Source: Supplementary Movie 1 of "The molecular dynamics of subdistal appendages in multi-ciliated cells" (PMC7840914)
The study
The authors study the scaffold protein ANKS1A in multi-ciliated ependymal cells, which line the brain ventricles and whose motile cilia move cerebrospinal fluid. They compare wild-type mice with ANKS1A knockout mice, looking at the basal bodies and basal feet of the cilia and at ciliary function.

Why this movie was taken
It is a functional test of fluid flow on living tissue. Lateral walls of the lateral ventricle were freshly dissected from young adult mice and kept in L-15 medium at 37 °C. Fluorescent microbeads (2 µm, green) were deposited on the ventricular surface from a glass micropipette and filmed with a fluorescence dissection microscope; the methods give 1.4 frames per second. Only the beads are labelled, not cells or cilia. Left panel: wild type (ANKS1A+/+). Right panel: knockout (ANKS1A-/-). AD marks the anterior-dorsal region. Each panel has its own clock, apparently in seconds, from 0 to 26.384 (left) and 25.364 (right). No scale bar is visible in the frames seen.

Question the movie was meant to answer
How do beads move over the ventricular surface in each genotype, in path and speed?

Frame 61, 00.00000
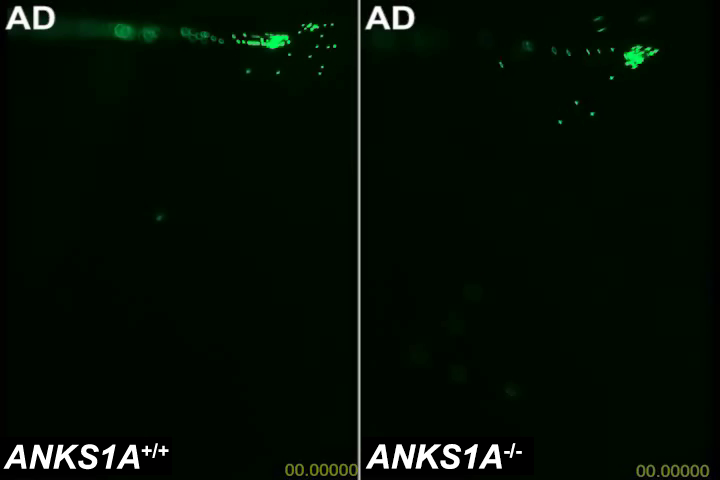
The living sheet here is the ependyma, the epithelium lining the lateral ventricle, and only the beads in the fluid above it are visible. Each multi-ciliated cell carries a tuft of motile cilia, each rooted in a basal body. From other work, a basal foot projects from the side of each basal body toward the direction of ciliary flow and organises microtubules (PMC9643470), helping the cilia of one cell to beat in the same direction. Neighbouring cells align their tufts too, so the strokes add up to a directed current of cerebrospinal fluid close to the wall. ANKS1A is a scaffold protein, and the experiment asks whether tissue lacking it still propels fluid as fast and along as straight a path.

At time zero some beads are already present on both walls: a dense cluster lies near the dorsal edge in each genotype, with a few beads scattered around it. The row of increasingly blurred beads leading to each cluster is probably still inside the micropipette, so the cluster probably marks its tip and neither should be read as flow. Most of the wall beyond is nearly bead-free, leaving clear ground for tracking, although a few faint, out-of-focus beads hang over the ventral knockout wall. The scattered beads could have been moved by ejection or by cilia; one frame cannot separate these, or reveal any genotype difference.

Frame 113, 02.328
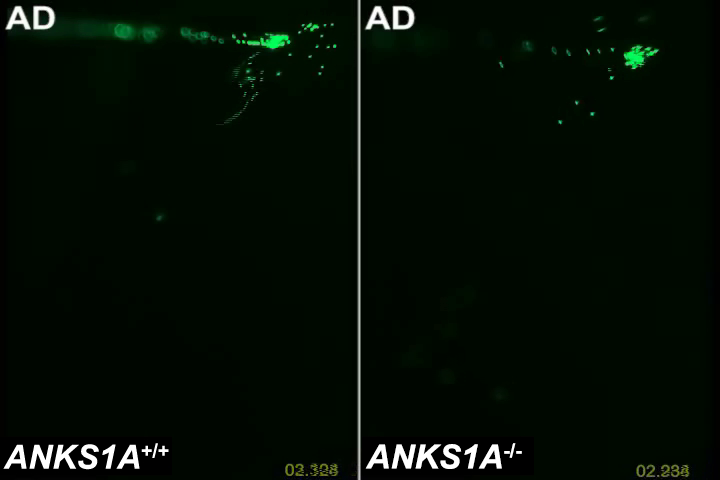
The wild-type ependyma is already driving a current away from the dorsal edge. Beads leave the cluster one or a few at a time, the first within 0.8 s, and head ventrally and toward the side marked AD. The drive is strong beyond the start of the path: a bead lying ventral to the source at 1.55 s is probably the one that reappears, blurred, more than a third of the field's width farther on at 2.33 s. By the end of the interval the beads near the source form a curved file, which fits many tufts beating in aligned directions, each passing beads to the next. Ejection from the pipette may give the first push.

The scattered beads in both genotypes have not moved, so they are probably stuck to tissue or mucus and do not report flow.

Over the knockout wall, the cluster stays put and at most one faint bead appears beside it. The out-of-focus beads far from the cluster drift slowly toward the AD side, so fluid above that wall is not still. It is too early to call this a weaker ciliary drive, because fewer beads may simply have been released.

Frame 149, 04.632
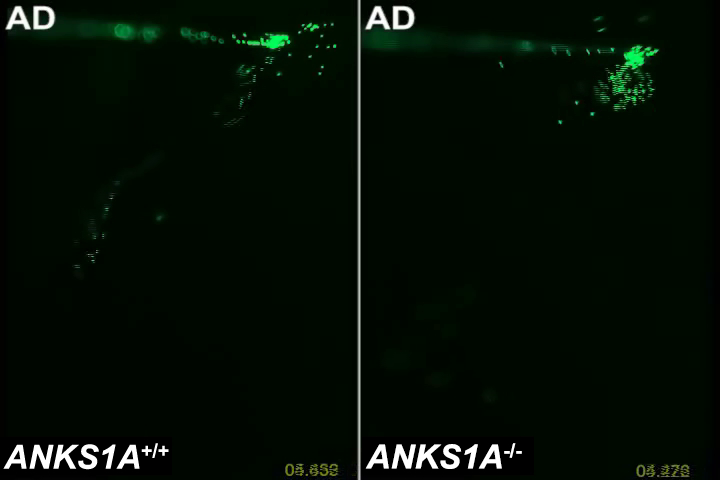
The wild-type ependyma carries beads well across the wall along one curved path: by 3.9 s a sharp bead is already at its far end, and by 4.7 s blurred beads behind it are bending ventrally. This resembles the known course of ventricular fluid, which runs anteriorly along the dorsal corridor, bends ventrally at the anterior horn and then heads back ventro-posteriorly toward the foramen of Monro (PMC11870595). Fresh beads leave the dorsal edge on nearly the same track, so the direction of drive is stable, as expected if many tufts share an alignment. The file blurs midway and sharpens again further on, probably because beads rise above the curved wall and then approach it. Beads gather at the far end, where the leading bead has moved little since 3.9 s, suggesting the current slows or weakens there.

Over the knockout wall, dozens of beads appear at once beside the cluster between about 3.7 and 4.5 s, as the pipette glow also brightens. This is probably ejection, so the earlier stillness did not measure ciliary drive. The beads spread as a rounded cloud, with little net advance yet. Poor alignment could do this, but so could a larger puff.

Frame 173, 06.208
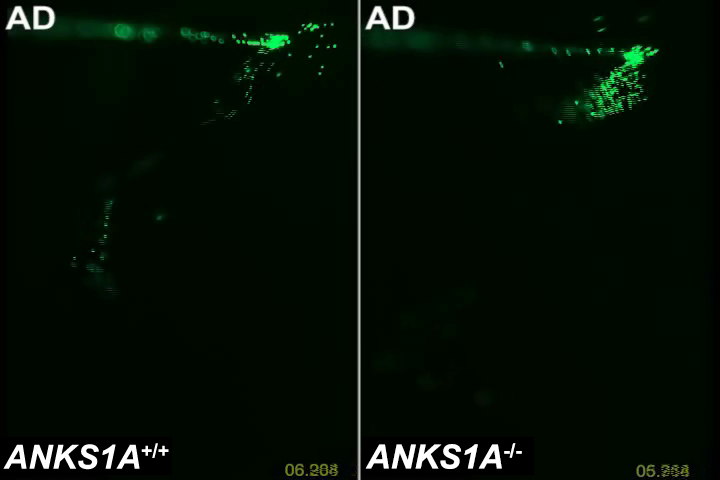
The knockout ependyma now shows directed transport: the rounded bead cloud stretches into a wedge heading ventrally and toward the AD side, much like the first stretch of the wild-type path. Its cilia therefore probably keep some shared beat direction, which weakens my earlier suggestion that poor alignment caused the rounded spread. However, the front advances only a short distance in about 1.5 s, far less than early wild-type beads covered in similar time, and it stays broad. Weaker or less coordinated strokes would fit, but beads are still connected to the source, so pipette outflow and a larger bead load may contribute. The front blurs, probably as beads rise off the wall. It reaches three scattered beads that stay in place, supporting that they are stuck.

The wild-type ependyma keeps feeding beads along its established track. At the far end they creep on, and blurred beads turn away from the AD side, so the current there slows and bends rather than stopping.

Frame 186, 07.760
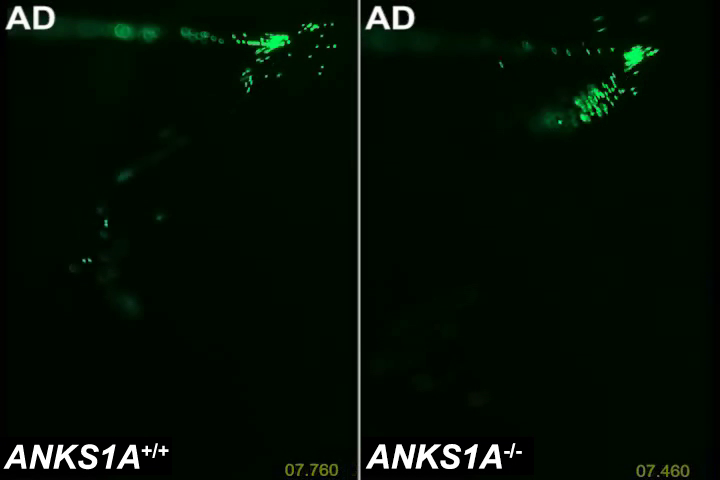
The knockout ependyma is now probably moving its beads by ciliary drive. Between 06.714 and 07.460 the cloud largely separates from the source yet keeps advancing ventrally and toward the AD side, so the earlier worry that pipette outflow was feeding it carries less weight. Its trailing beads are swept forward and the wedge narrows into a band, as expected if neighbouring tufts still share a stroke direction. The blurred front passes a bead that stays fixed, so that bead is probably adhering to the wall.

The difference from wild type looks mainly like one of speed. Over about 0.75 s the knockout front creeps forward, whereas the wild-type midsection empties and blurred beads appear several times farther along the same curve, although individual beads cannot be matched with certainty between exposures. Weaker or less synchronised strokes could explain the lag, as could the denser bead load.

At the wild-type far end, beads continue bending ventrally, away from the AD side, and blur, probably as they lift off the wall.

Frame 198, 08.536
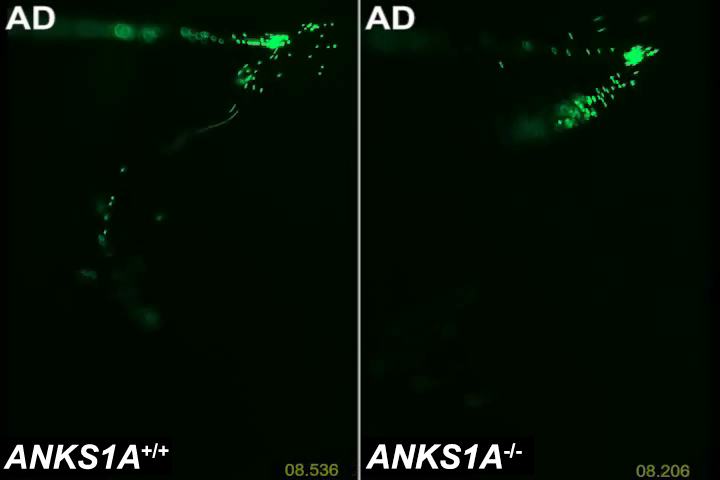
The wild-type ependyma is drawing a fresh batch of beads into the same current. A small group gathers just ventral to the source, and ahead of it thin streaks run almost end to end in one smooth curve along the established path. Lone beads on this stretch drew streaks only about a third as long around 5.4 to 7.0 s, so this is probably several beads in line rather than one bead's travel. The lack of wobble suggests that successive tufts push in gradually turning but locally aligned directions. The streak fades and blurs distally, supporting the idea that flow lifts beads off the wall midway. Farther on, beads line up in a narrow file, while the far blurred bead moves only a short way ventrally, so drive is weaker at the far end.

The knockout ependyma still moves its band in a consistent direction, past the adhering bead, but the front advances only about 7% of the field's width in 0.75 s, no farther than that slow distal wild-type bead. The band also lengthens: a thin tail now reaches back toward the source. Slower near-wall flow could leave these beads behind, or they could be newly released, so my earlier description of separation from the source was too firm.

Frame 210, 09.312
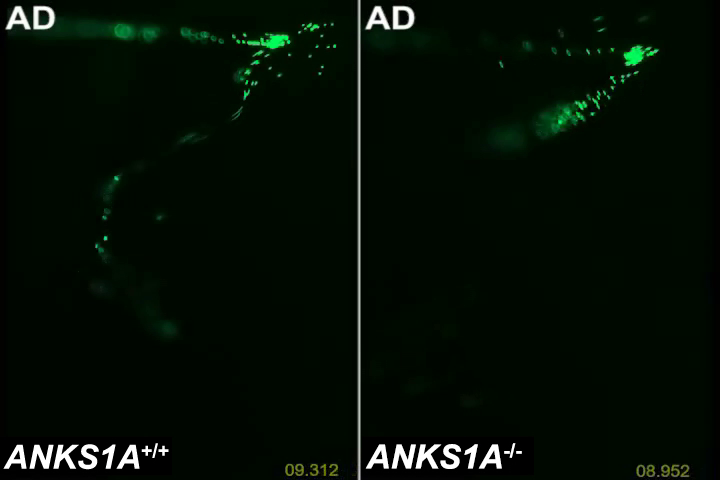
The wild-type ependyma funnels its fresh batch of beads into a narrow lane. Beads that were loosely grouped ventral to the source now form a file of short streaks curving from the dorsal edge onto the established path, with more streaks ahead. Batches released seconds apart thus converge on the same track, as expected if tuft alignment, fixed in the tissue, sets the route. One blurred bead beside the source lags behind, probably outside the fast layer. The far blurred bead creeps on ventrally, away from the AD side.

The knockout ependyma keeps its band on a steady heading, but the front advances only about as far as that slow wild-type bead. Direction is preserved while drive looks weak, though the dense bead load remains a possible cause. Beads in the main group now blur about where the front did earlier, so they probably rise, or the wall curves away, at that place. The tail thins while the adhering bead stays fixed, so mostly already released beads are being carried forward.

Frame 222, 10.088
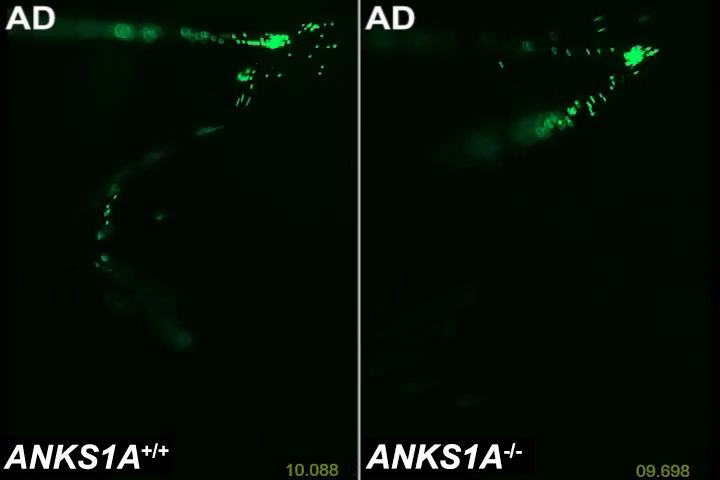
The wild-type ependyma clears its fresh batch quickly: the chain linking source to path has gone, leaving a small clump and a few short streaks just ventral to the source, and a longer streak already on the turn toward the AD side. Beads farther on still trace the same curve, so tuft-driven direction remains stable. The clump sits where the lagging bead was and looks sharper, so it may be held near the surface, perhaps by mucus or cilia, which makes my suggestion that it lay outside the fast layer less certain.

The knockout ependyma carries its band forward intact. The blurred front and main group advance by similar small steps, keeping their spacing with little sideways spread, so shared beat direction probably persists while thrust looks weak. The tail opens into gaps, and a few beads near the source scarcely move. This suggests slow near-wall flow or adhesion, with little new release. Wild-type drive also slows distally, so only the early path offers a fair speed comparison.

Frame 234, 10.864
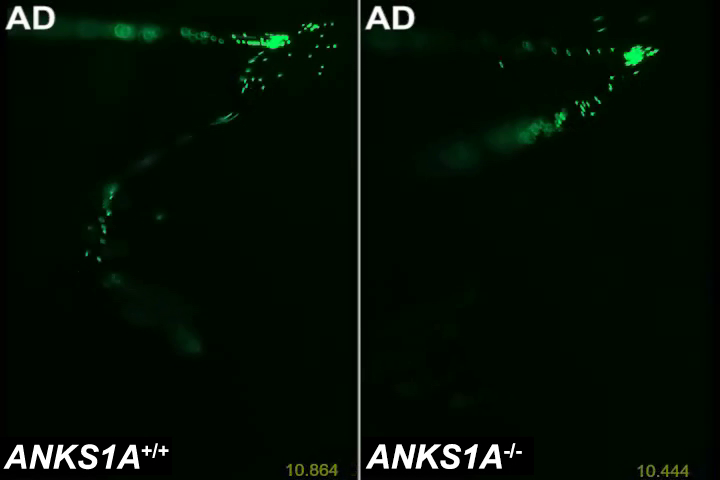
The wild-type ependyma keeps drawing beads into its established current. The clump ventral to the source has broken into separate beads, while short streaks again link it to the source and longer ones reach the turn toward the AD side. One bead at the clump's edge has not moved since time zero, so it is probably adhering, but the others were at most held briefly or were simply a group passing it. Farther on, the file bunches at the bend and loosens into two strands, and the far blurred bead creeps on ventrally. Drive probably weakens or varies across neighbouring tufts there.

The knockout ependyma still pushes its band on the same heading, but the band is stretching. The blurred front and main group advance by similar small steps, while the sharper beads behind shift much less and a gap opens between them. Since these trailing beads are closer to focus, they probably lie in slower fluid near the wall or brush against cilia, although weaker local beating is also possible. Transport is thus directed but slow, even on its early path.

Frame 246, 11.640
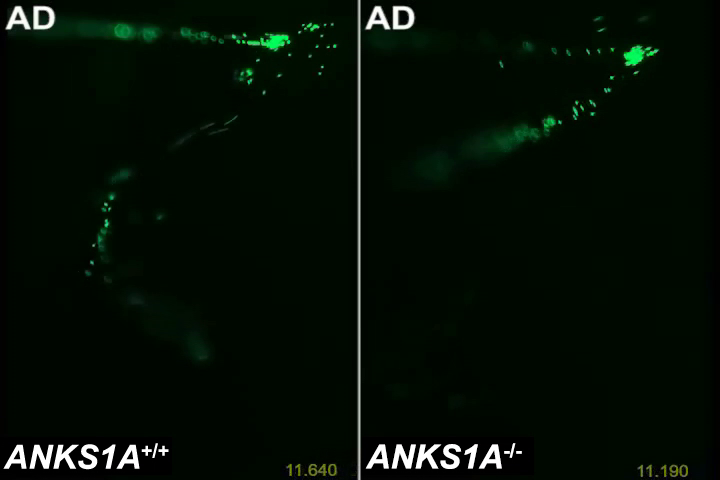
The wild-type ependyma again sweeps its early path clear. The chain from the source is gone, and thin, nearly parallel streaks run side by side along the turn, as expected if neighbouring tufts there push in the same direction. Just ventral to the source, loose beads have drawn into a compact clump close to where one sat at 10.088. This spot therefore probably collects beads repeatedly before release, perhaps in slower fluid between tufts or on mucus, rather than my simple passing group. Distally, a blurred bead continues around the bend, but the farthest one barely advances.

The knockout ependyma keeps the same heading with a graded drive: the blurred front moves several times farther than the sharp trailing beads, and the group between them moves an intermediate distance while starting to blur. This supports slow fluid near the wall and faster fluid above, although spatially varying ciliary thrust remains possible. The front now outpaces the farthest wild-type bead, so the knockout is not slower everywhere.

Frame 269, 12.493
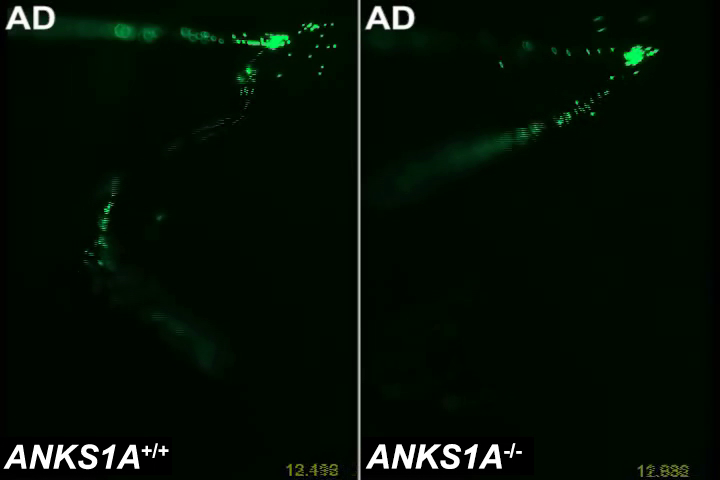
The two ependymal sheets now seem to route fluid differently. The knockout front keeps moving toward the AD side and has gone farther that way than the wild-type bend, without turning ventrally. Loss of ANKS1A could change local tuft alignment, but the front is very blurred and probably well above the wall, where surface cilia steer it less. The release site or wall shape may also differ, so this does not establish a polarity defect.

Speed in the knockout remains graded: the front moves most, the middle group less and the sharp trailing beads least. These trailing beads, previously side by side, draw into a narrow file past the adhering bead, so near-wall drive is slow but still locally coherent.

In wild type, beads again link the source, the collecting spot and the turn, supporting repeated holding and release along a stable route. Distally, blurred beads creep farther ventrally. This frame mixes successive exposures, including their clocks, so it is unsuitable for measuring speed.

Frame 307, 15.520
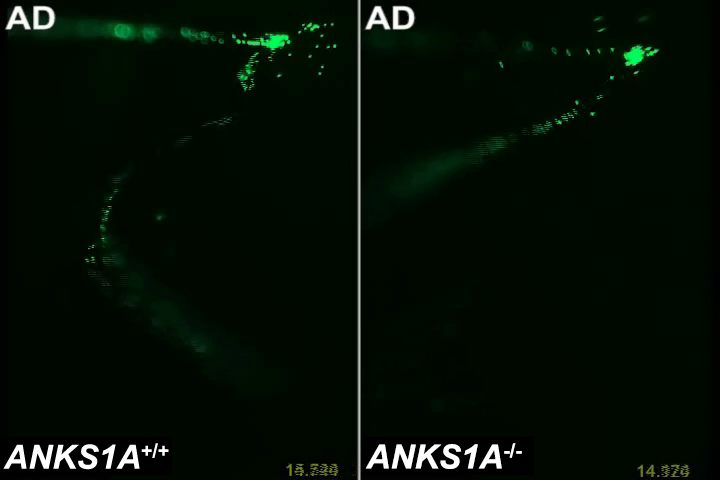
The wild-type ependyma keeps refilling and emptying one stable route. Around 14.0 s its early path holds little more than a single streak at the turn, then fresh beads reconnect source, collecting spot and turn, and the spot is crowded again by the end. Release is therefore intermittent while the drive persists. Farther on, blurred beads follow earlier ones around the bend and the trail lengthens ventrally and fades, so even the slower distal current is reproducible.

The knockout ependyma moves its near-wall groups along one heading, but slowly: between clean exposures the sharp trailing clump advances only about a third of a wild-type streak's length. The clump also loosens into a string and begins to blur, probably as its leading beads rise into faster fluid. This supports layered flow, though uneven ciliary thrust remains possible. The blurred front has reached the field edge, and the cloud there now dips slightly more ventrally than its first arrival. A ventral turn may therefore begin at the edge of view, which further weakens my suggestion of different routing.

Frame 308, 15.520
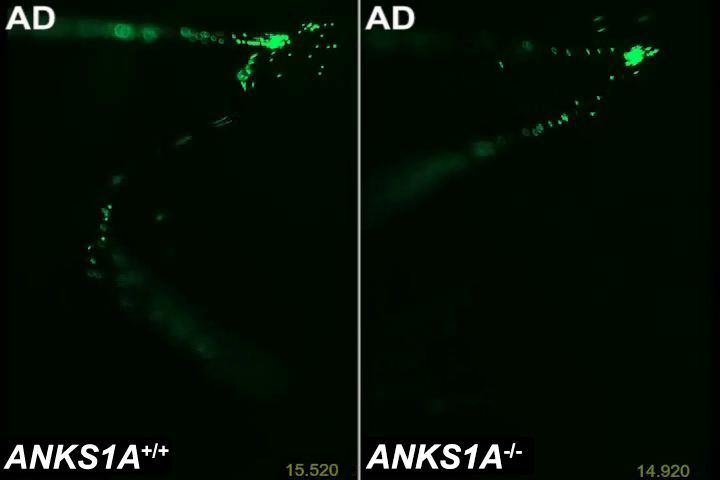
The two sheets barely advance here, because the previous frame already mixed this exposure with the one before. This clean exposure does let each bead report its own speed. In wild type, beads leaving the collecting spot make short ventral streaks, those at the turn make longer parallel ones, and those at the bend stay round. The tissue therefore speeds beads up out of the spot and slows them toward the bend, probably because ciliary thrust or bead height varies along the route. Beads crowd where they are slow and thin out where they are fast, so the collecting spot is probably a patch of slow flow, around a bead that has stayed fixed there since time zero. Brief holding of other beads remains possible but is not required.

Along the knockout path, the in-focus beads are round or nearly so, even on the early stretch. If exposure times match, this supports weaker near-wall drive without having to match beads between exposures. Their single file still follows one heading, so some shared stroke direction probably remains.

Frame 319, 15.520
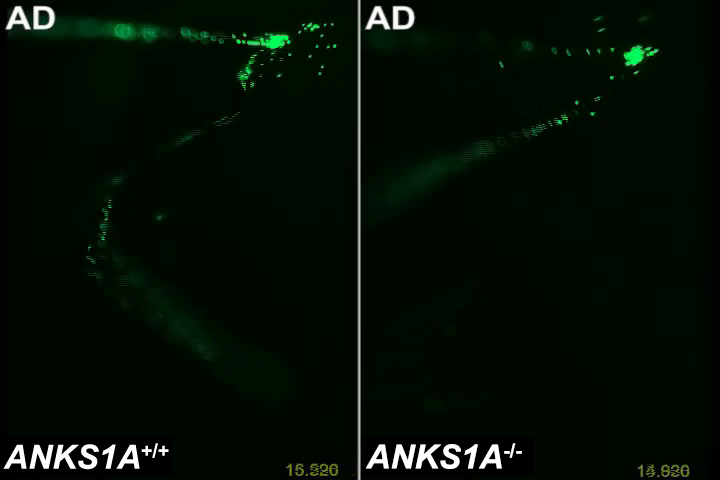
Both ependymal sheets seem to keep the same flow pattern. One exposure is held for nearly the whole interval, and only the last frame blends in the next, so this is about one exposure step of movement, and the blended streaks cannot give speed.

Blending does separate moving beads from fixed ones. In wild type, some beads at the collecting spot, and those at the turn and the bend, appear at more than one position, still along the same curve. The collecting spot mixes both kinds: the bead fixed there since time zero stays single, while others move past it, so slow flow and adhesion probably act together. One faint bead inside the curve stays in place, so it is probably stuck or lies in fluid the main current barely reaches.

In the knockout, the trailing beads fill in a nearly continuous line on their existing heading, beside an adhering bead that stays single. Near-wall transport therefore remains directed, and this step adds no new evidence about the strength of ciliary thrust.

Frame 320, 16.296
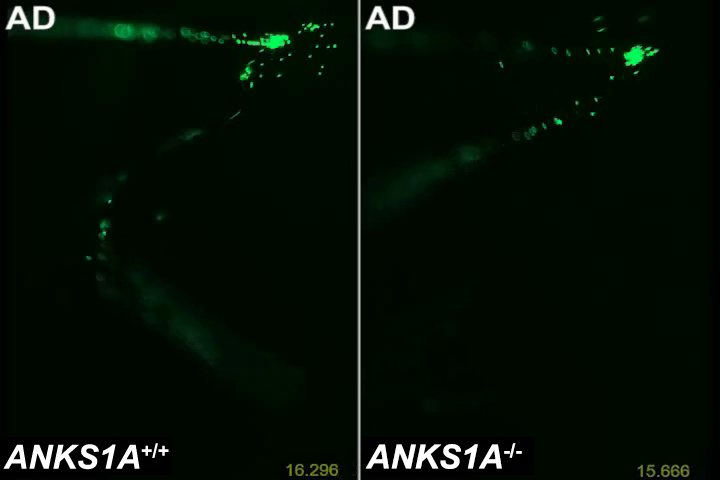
The wild-type ependyma keeps its speed pattern in this second clean exposure, so the pattern probably belongs to the tissue rather than to one batch of beads. Beads remain crowded and compact at the collecting spot, one bead leaves it as a short ventral streak, another draws a longer, thin streak at the turn, and those at the bend are round. At the bend, sharp and blurred beads lie almost side by side, so they probably travel at different heights above the cilia; wall curvature alone cannot explain all the blur. The distal trail creeps slightly farther ventrally.

The knockout ependyma still guides its beads in single file, but they show no comparable streaks. Along the file they grade from sharp points to rings to haze, consistent with gradual lifting off the wall, or a wall that falls away. Slow but directed near-wall transport fits weaker or less synchronised ciliary thrust with some shared stroke direction, although bead height and local wall shape could also contribute.

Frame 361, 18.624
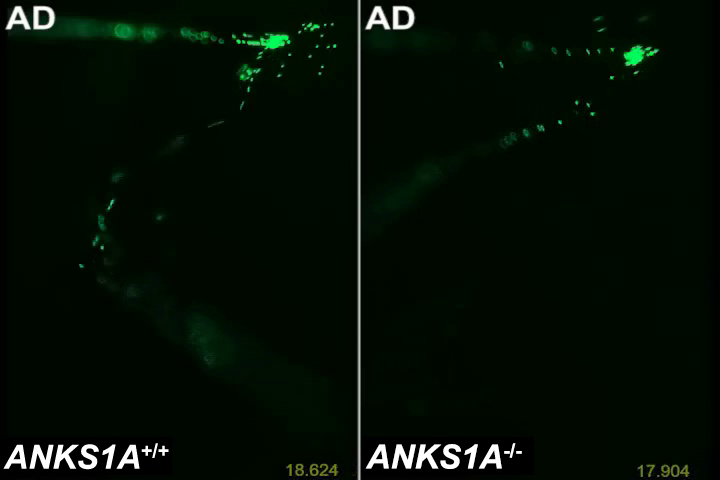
The wild-type ependyma steers beads around the bend close to its surface. Around 17.8 s, sharply focused beads there line up along the ventral turn, away from the AD side. Earlier I could follow this turn mainly in blurred beads, so aligned tufts in the wall probably help set it. Upstream, paired parallel streaks appear at the turn, followed by a longer one, while fresh beads refill the link from source to collecting spot. Some beads at the bend are now stretched along the path, so my description of them as simply round and slow was too uniform; speed there probably varies with height above the cilia.

The knockout ependyma still moves its near-wall file on one heading, but over about 2.2 s the sharp beads advance only about one wild-type streak length. The blurred cloud ahead moves farther and now curves ventrally as it nears the field edge, so the knockout route is not simply straight; it may turn as wild type does, but farther toward the AD side. Near the source, one bead creeps while two neighbours stay fixed, so adhesion alone cannot explain the lag. Weak or poorly synchronised thrust remains a plausible cause.

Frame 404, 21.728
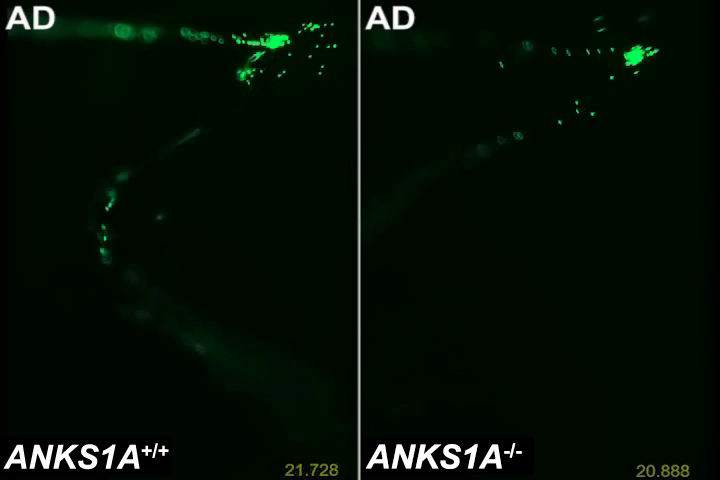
The wild-type ependyma passes a small batch of beads from the turn to the bend within about two exposures, showing its strongest drive between them. Paired streaks gather at the turn around 20.2 s, a chain of streaks spans the midsection at about 21.0 s, and beads then arrive at the bend while the stretch behind the last streak lies empty. Beads stop streaking and bunch at the bend, then mostly blur as they move ventrally, so flow probably slows there before lifting them off the wall. Curved streaks again feed the collecting spot, where a three-lobed clump now keeps its shape between exposures. Some arriving beads are thus probably sticking there, beside the one fixed since time zero.

The knockout pair at the head of the near-wall file keeps its heading, but covers less than that last streak's length in about 3 s. Since one exposure cannot outlast the 0.78 s frame interval, the wild-type bead is probably at least fivefold faster, assuming equal magnification. The pair also blurs into rings, so lifting off has not brought it to wild-type speed here. Weak or poorly synchronised ciliary thrust fits, though path position and bead height still differ.

